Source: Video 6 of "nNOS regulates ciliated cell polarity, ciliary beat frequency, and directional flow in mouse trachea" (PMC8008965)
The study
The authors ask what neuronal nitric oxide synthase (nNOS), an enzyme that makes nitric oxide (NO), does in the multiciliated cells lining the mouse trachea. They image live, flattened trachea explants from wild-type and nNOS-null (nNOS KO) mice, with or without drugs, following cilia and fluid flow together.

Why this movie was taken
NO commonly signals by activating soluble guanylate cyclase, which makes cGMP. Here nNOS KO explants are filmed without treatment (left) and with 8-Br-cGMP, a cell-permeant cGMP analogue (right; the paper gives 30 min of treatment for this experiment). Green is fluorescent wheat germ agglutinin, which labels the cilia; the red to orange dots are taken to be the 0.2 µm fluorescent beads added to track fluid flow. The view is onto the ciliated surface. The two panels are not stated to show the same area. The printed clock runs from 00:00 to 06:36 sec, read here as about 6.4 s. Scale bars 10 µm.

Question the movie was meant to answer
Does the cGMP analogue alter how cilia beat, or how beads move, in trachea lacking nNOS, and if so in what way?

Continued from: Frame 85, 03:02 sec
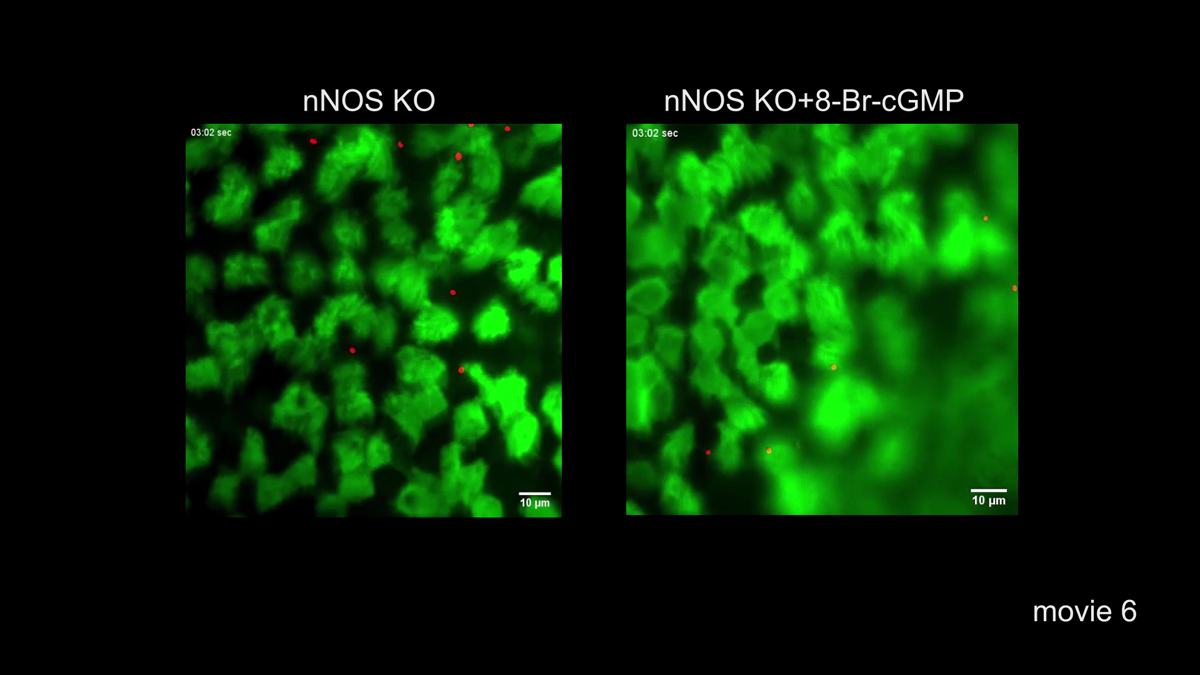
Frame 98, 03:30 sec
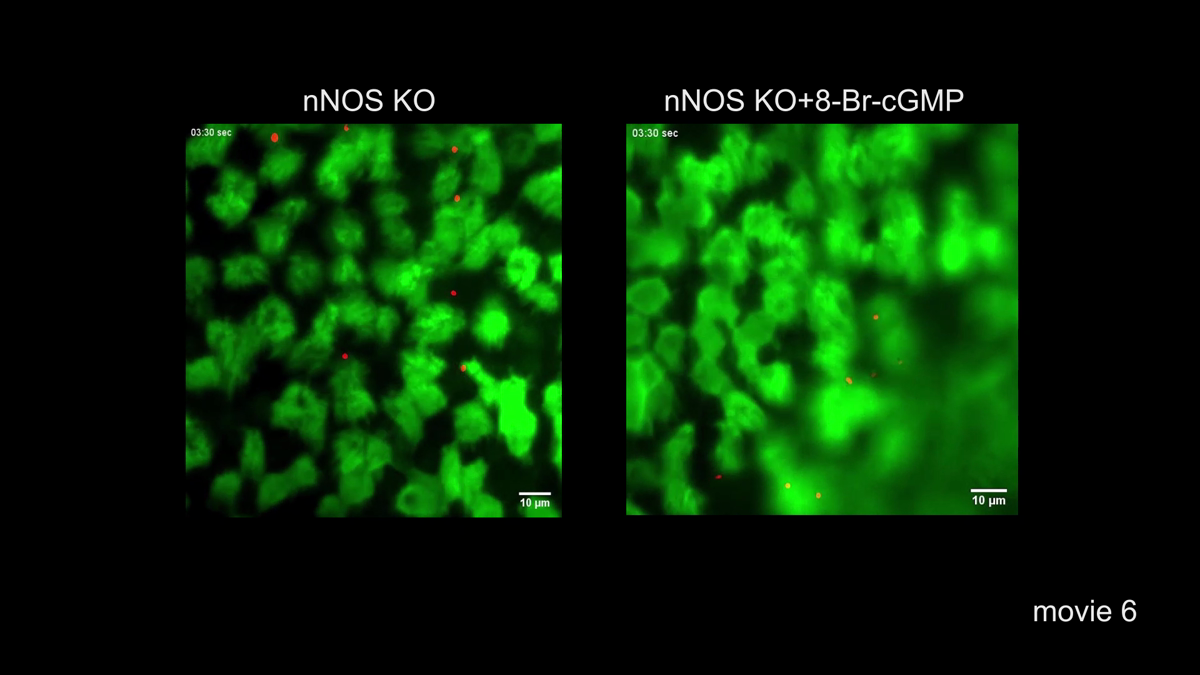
The untreated knockout cilia do move fluid, but in this interval not in one common direction. Over about 0.47 s, two beads near different tufts each travel some 12–13 µm (about 26–29 µm/s), as far as several treated beads, yet roughly at right angles to each other. One, if it is the same bead throughout, advances, slips back about 2–3 µm, then jumps about 7 µm in some 0.07 s. Locally misaligned or intermittent strokes could cause this, so I moved away from misalignment too soon. Three others rock within 1–3 µm; one sits at a tuft's tip and may be tethered.

The treated cilia keep a more uniform flow. Two neighbouring beads run side by side for 11–12 µm at about 23–31 µm/s, and others go broadly the same way. The fastest covers about 14 µm in a quarter of a second (56 µm/s), roughly twice the untreated averages. One waits, then jumps about 5 µm; the bead freed earlier goes about 5 µm and stalls beside the next tuft, so near-surface drag or sticking also acts here. Shared direction and sustained speed both separate the tissues.

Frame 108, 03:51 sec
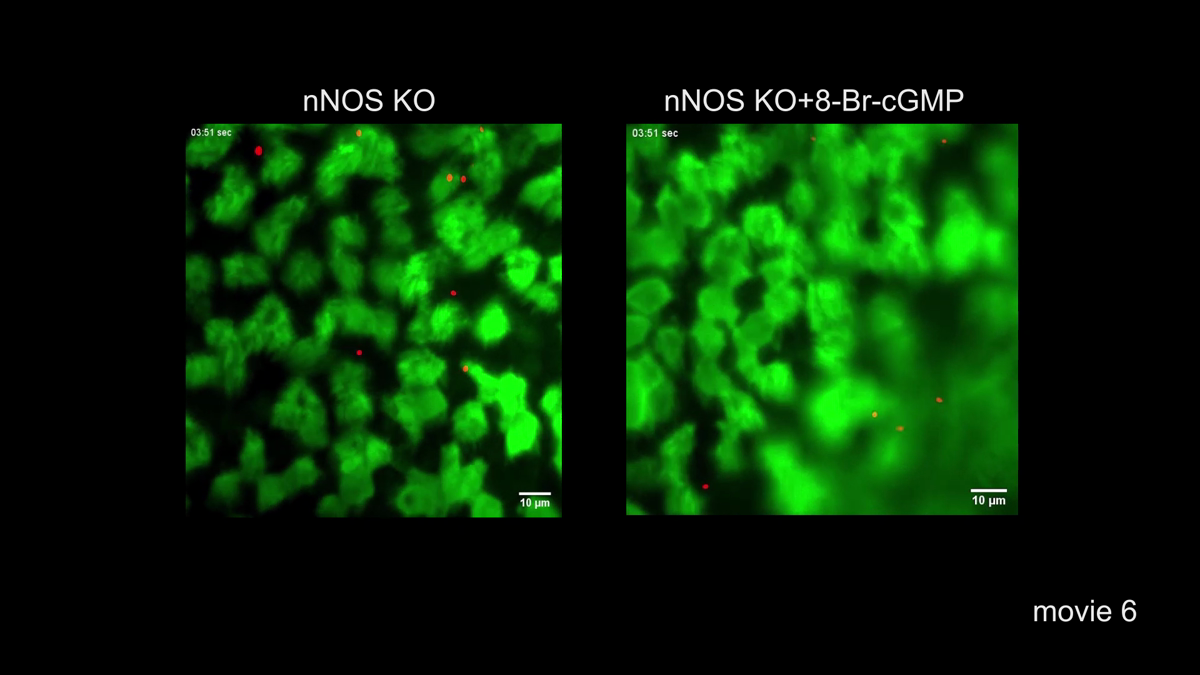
The treated knockout cilia keep sweeping fluid one way, but not every stroke pushes it at the same moment. In about 0.35 s, three beads past the sharp tufts, including the one freed earlier, travel some 12–15 µm (roughly 34–49 µm/s), and a fourth goes about 12 µm before it is lost from view. Some surge, one by nearly 8 µm in 0.07 s, while a bead about 15 µm away almost pauses; it then surges as the other stalls. This qualifies my earlier idea of shared timing. Neighbouring treated tufts beat at different rates, some near 6 Hz beside others at 8–10 Hz, so their strokes must drift in and out of step, though bead height could also contribute to the uneven advance. The gap among the sharp tufts opens twice, about 0.17 s apart, consistent with 6–7 Hz. Another bead near the field's margin drifts 4–5 µm partly across the main flow.

The untreated cilia still transport fluid locally and unevenly. One bead goes about 9 µm, mostly in one hop, another drifts 4–5 µm almost oppositely, and two stay put, perhaps tethered. Two more draw together between tufts, though their identities are uncertain.

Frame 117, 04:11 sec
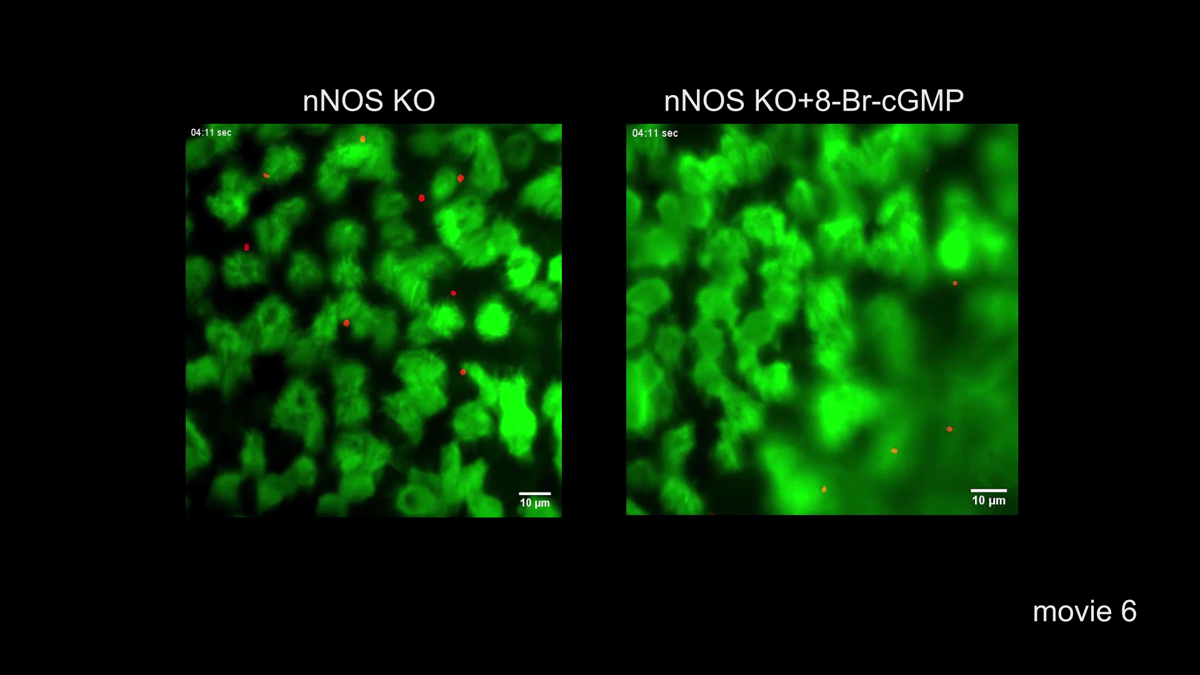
The untreated knockout cilia move fluid, but their strokes still do not add up to one current at this moment. Over about 0.33 s, one bead travels about 8 µm, mostly in the first third before stalling at a tuft, while another climbs steadily for about 10 µm (30 µm/s) in nearly the opposite direction until it lies against a tuft. A newly visible bead goes about 6 µm another way. Two others hardly move, and one of the converging pair stays in place. Poorly aligned tufts, or slow individual strokes and eddies between them, could explain this, while tethering may hold the stationary beads.

The treated knockout cilia keep a shared direction: two beads advance about 9 and 12 µm (26–36 µm/s), with little pausing. Another, beside a bright blurred tuft, goes the same way at roughly 55 µm/s, probably higher in the fluid. The gap among the sharp tufts is open at first, largely fills, and is clearly open again after about 0.22 s, which does not fit 7 Hz neatly. Cilia on its different sides beat at different rates, about 6–7 and 8–10 Hz, so the gap need not close once per beat. The contrast in direction holds.

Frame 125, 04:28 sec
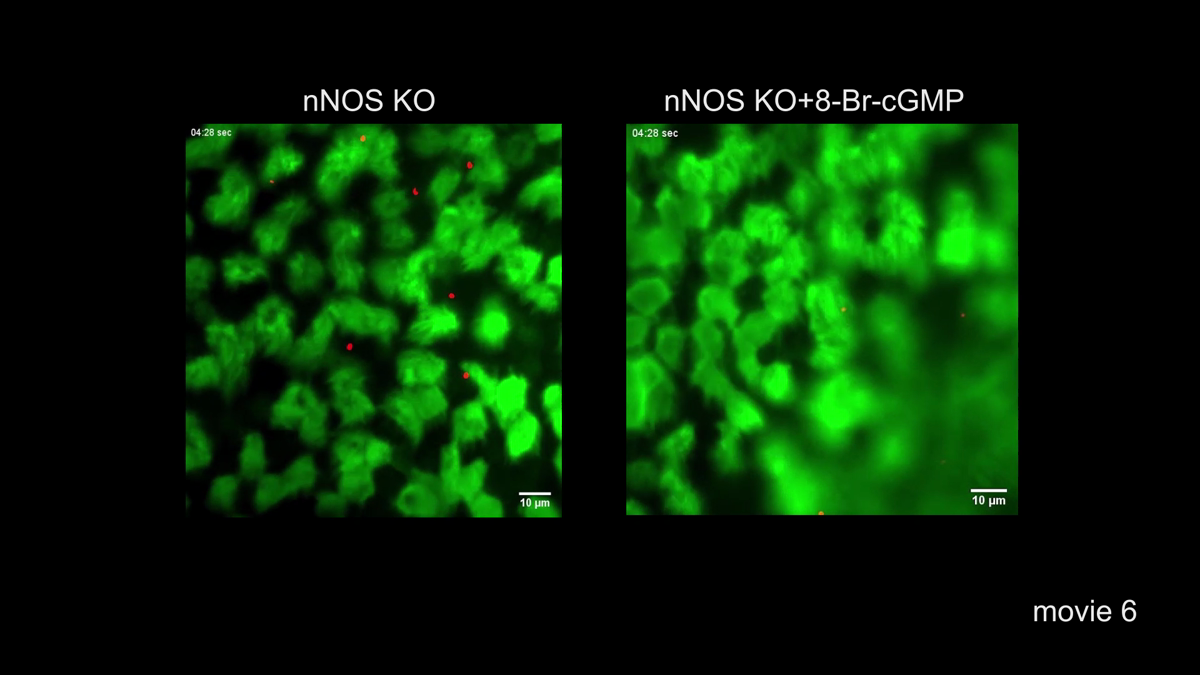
The cGMP-treated knockout cilia still drive one shared current, and now do so clearly beside a sharply focused tuft. Over about 0.26 s, a bead newly in focus there travels roughly 16 µm (about 60 µm/s) in pulses: it jumps some 4–5 µm in one 0.04 s step, stalls for about two steps, then jumps 6–7 µm. Those surges, about 0.11 s apart, fit successive effective strokes at 8–9 Hz, within the range of the treated tufts. Three other treated beads go broadly the same way by 6–9 µm (22–33 µm/s), and two of them fade, probably leaving focus.

Untreated cilia again push beads locally and give back much of what they move. The bead that had just climbed about 10 µm to a tuft falls back about 7 µm, mostly in a single step, then nearly stops in the gap it came from. It was not tethered, and its contrary travel was largely a slow back-and-forth excursion, as a slowly swinging tuft or an eddy would produce. One of the converging pair moves about 5 µm almost oppositely; the other swings about 3 µm. Intermittent propulsion fits, though brief adhesion could also produce such hops.

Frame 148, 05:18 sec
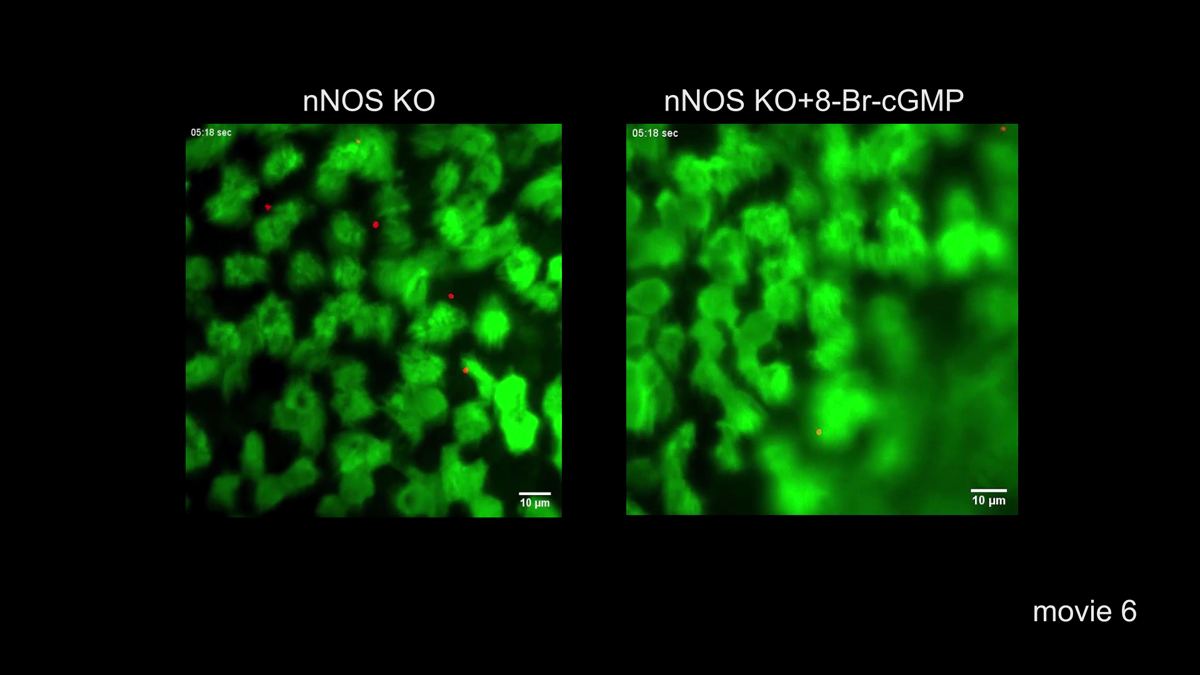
The cGMP-treated knockout cilia sustain strong directional flow. One bead beside the sharp tuft travels about 26 µm in roughly 0.4 s before it is lost. It gains 8–9 µm in each 0.14 s, a steady 60 µm/s. A second goes the same way, more slowly (about 12 µm in 0.56 s), perhaps because it lies in slower fluid. A late arrival near a blurred tuft moves about 8 µm at a similar speed to the first, but at a flatter angle. Beads are seen only about once per beat here, so smooth progress does not rule out pulses.

Untreated cilia keep changing shape, and their moving beads now share a rough direction. If identities hold through brief losses, three drift about 6, 8 and 16 µm the same diagonal way, at roughly 10–20 µm/s. My claim that the untreated strokes do not form one current was therefore too general: alignment may vary with place or time. One bead between tufts stays put throughout, and another at a tuft's tip shifts only 1–2 µm, probably tethered or in still fluid. In this interval, the contrast is mainly speed and steadiness.

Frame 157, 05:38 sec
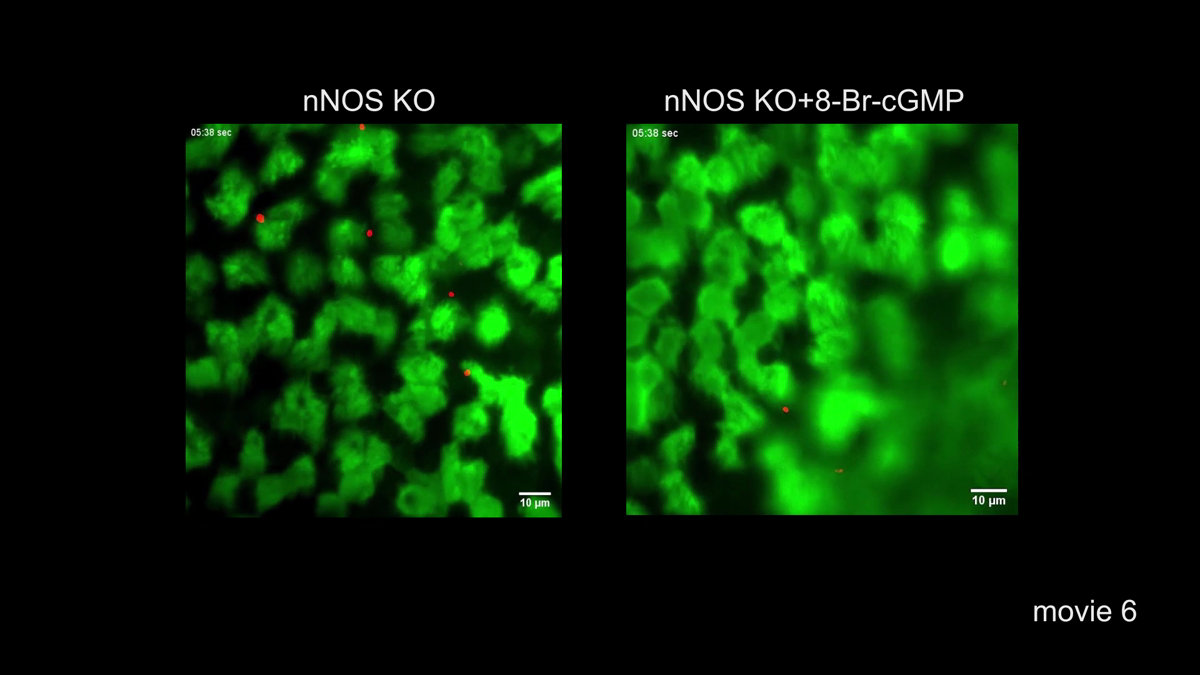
The treated knockout cilia still push fluid in pulses. Over about 0.33 s, one bead passing the bright blurred tuft advances some 12 µm (38 µm/s). It gains about 5 µm in 0.07 s, slows, gains nearly 3 µm in one 0.04 s step, then slows again, as expected from successive effective strokes. A second goes about 5 µm the same general way and leaves the field. Another appears between the sharp tufts and the blurred one, probably entering focus.

The untreated cilia give clearer evidence of a local rhythm: a bead between tufts swings 2–3 µm and repeats about every 0.14 s, twice in succession. Cilia of the tuft beside it beat near 7 Hz, among the fastest in this tissue and similar to treated cilia, while many other untreated tufts go through less than one full cycle in the same time. Net transport is weaker: two other beads move about 4–5 µm each in nearly opposite directions, and two near the bright tuft shift 1 µm or less. The common drift seen just before therefore did not last, favouring local or intermittent alignment, with tethering still possible.

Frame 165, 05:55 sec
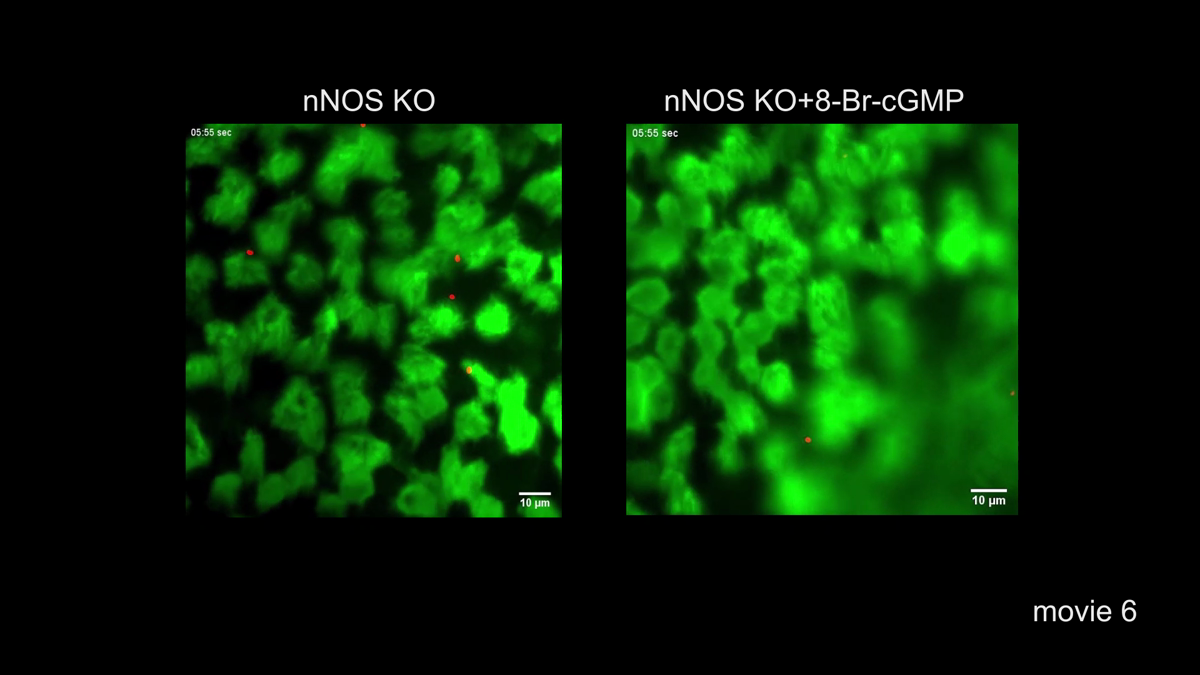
The untreated knockout cilia can propel a bead as far as the treated ones do, but here with a larger backslip. Over about 0.28 s, one bead among the untreated tufts travels about 11 µm (roughly 40 µm/s). It advances 5–6 µm, slips back about 2 µm, then advances about 7 µm, as expected when effective strokes outweigh recovery strokes close to the surface. My last note's weaker net transport was therefore only local. The bead between tufts and the one at the bright tuft's tip shift about 1 µm, so propulsion is still patchy, or those beads are held.

The treated cilia move a bead past the blurred tuft almost the same distance, about 11 µm at 38 µm/s. It surges and slows, nearly pausing for one step, but never visibly slips back. A fainter bead goes about 4 µm the same general way. The analogue may make strokes more asymmetric or better coordinated, but a bead higher in the fluid would also slip back less. Peak speed does not separate the tissues here.

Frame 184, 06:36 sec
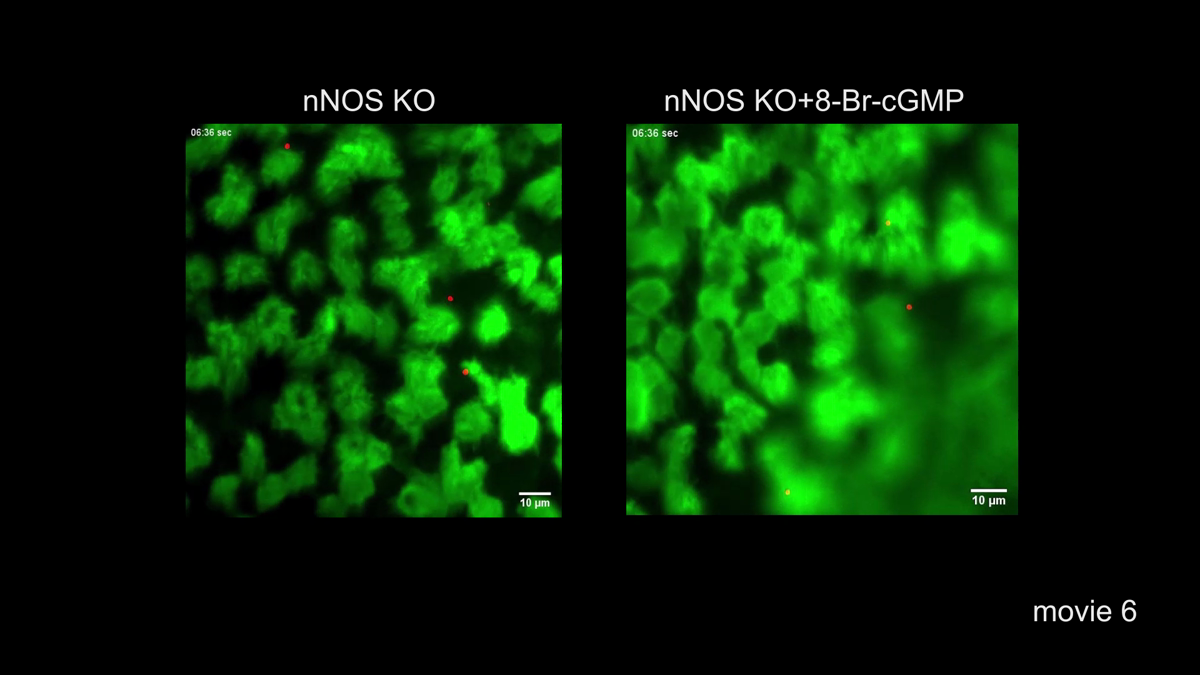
The cGMP-treated knockout cilia end the movie carrying fluid along a consistent path, while untreated transport stays patchy. Over about 0.68 s, one treated bead, if it is the same throughout, travels some 45 µm past several tufts (about 65 µm/s). A second follows nearly the same route at roughly 80 µm/s, so the current there persists across several beats. Another advances about 17 µm in a third of a second before it is lost. My last note's similar peak speeds therefore held only briefly.

Untreated tufts keep changing shape, yet the bead between them stays within 1 µm. The one at the bright tuft's tip swings 2–3 µm out and back, probably tethered. One bead rocks, then hops about 7 µm onto the next tuft and slows, and others shift only about 3 µm.

Overall, the analogue is associated with faster beating as well as faster, steadier transport. Across the movie, untreated tufts mostly beat at about 1–7 Hz (typically 3), many taking half a second or more per cycle, and treated tufts at about 5–10 Hz (typically 8). Bead height, adhesion or regional differences could still contribute to the transport contrast.

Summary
Multiciliated tracheal cells use dynein-driven cilia to sweep fluid along the airway, and the beads report where that fluid goes. Knockout cilia beat in both tissues from the first frames, so losing nNOS did not stop their motors. It left them slow here: untreated tufts mostly beat at about 1–7 Hz (typically 3), each at its own rate, and more than half of the moving areas stayed below 4 Hz. Treated tufts mostly beat at about 5–10 Hz (typically 8), and almost none were slow.

Treated beads shared one direction throughout, commonly at 20–60 µm/s, in surges probably driven by effective strokes. By 06:36 two had followed nearly the same route at about 65–80 µm/s.

Untreated transport was slower (typically about 10 µm/s along tracked paths) and patchy. Some beads rocked or stayed put. Others hopped 11–15 µm (02:29, 03:30, 05:55) with backslip, and one climbed 10 µm by 04:11 only to fall back by 04:28. Over longer times the moving beads drifted within one broad range of directions, so these cilia do pump, but weakly and unsteadily.

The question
Yes for both parts, as an association between two fields. With 8-Br-cGMP cilia beat roughly twice as fast, a difference already present by 00:26 and kept to the end. Beads move two to three times faster and more steadily; about a fifth of the larger untreated moves by untethered beads ran against their overall drift, and none of the treated ones did. The treated cilia in sharp focus show the same beat rate and bead speeds, so blur is not the cause. The clock's uneven steps allow beating up to 20 Hz to be detected, and almost none was found above 12 Hz.

In the companion movie of one knockout field before and after the analogue, slow tufts (below 4 Hz) fall from about 60% of moving areas to 3%, which argues against regional difference. In the companion wild-type movie untreated cilia beat typically near 5–6 Hz, between the two tissues here. This fits cGMP acting downstream of missing NO. Other work places the cGMP-dependent kinase PKG at airway cilia, where it is thought to raise dynein activity [PMC4588039]; this movie shows no pathway. Rates in Hz assume the clock's last digits are sixtieths of a second; the ratio between tissues does not. Bead height and adhesion could still affect the speeds.

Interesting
First, one untreated bead remains at a bright tuft's tip from 00:00 to 06:36, rocking a micrometre or two at about 7 Hz, the rate of a tuft beside it. Normal-speed beating there carries it nowhere. Mucus or ciliary glycoproteins may hold it. I am fairly sure it is held, but unsure how. Non-adhesive beads or a mucolytic wash would test this.

Second, treated surges coincided at 01:39 but alternated about 15 µm apart at 03:51. Neighbouring treated tufts beat at different rates, 6–7 Hz beside 8–10 Hz, so a fixed metachronal wave across them is unlikely and their strokes should drift in and out of step. Flow may stay smooth because many unsynchronised tufts push the same way. Confidence is moderate. Imaging above 200 frames per second with phase mapping would test it.

Third, the untreated tufts vary about tenfold in rate, from below 1 to above 7 Hz, and the treated ones only about twofold. The analogue may mainly rescue the slowest cells, as if cells differ in how much cGMP they retain without nNOS. Confidence is moderate in the narrowing, low in its cause. Following the same tufts during a dose series, with a cGMP reporter, would test it.

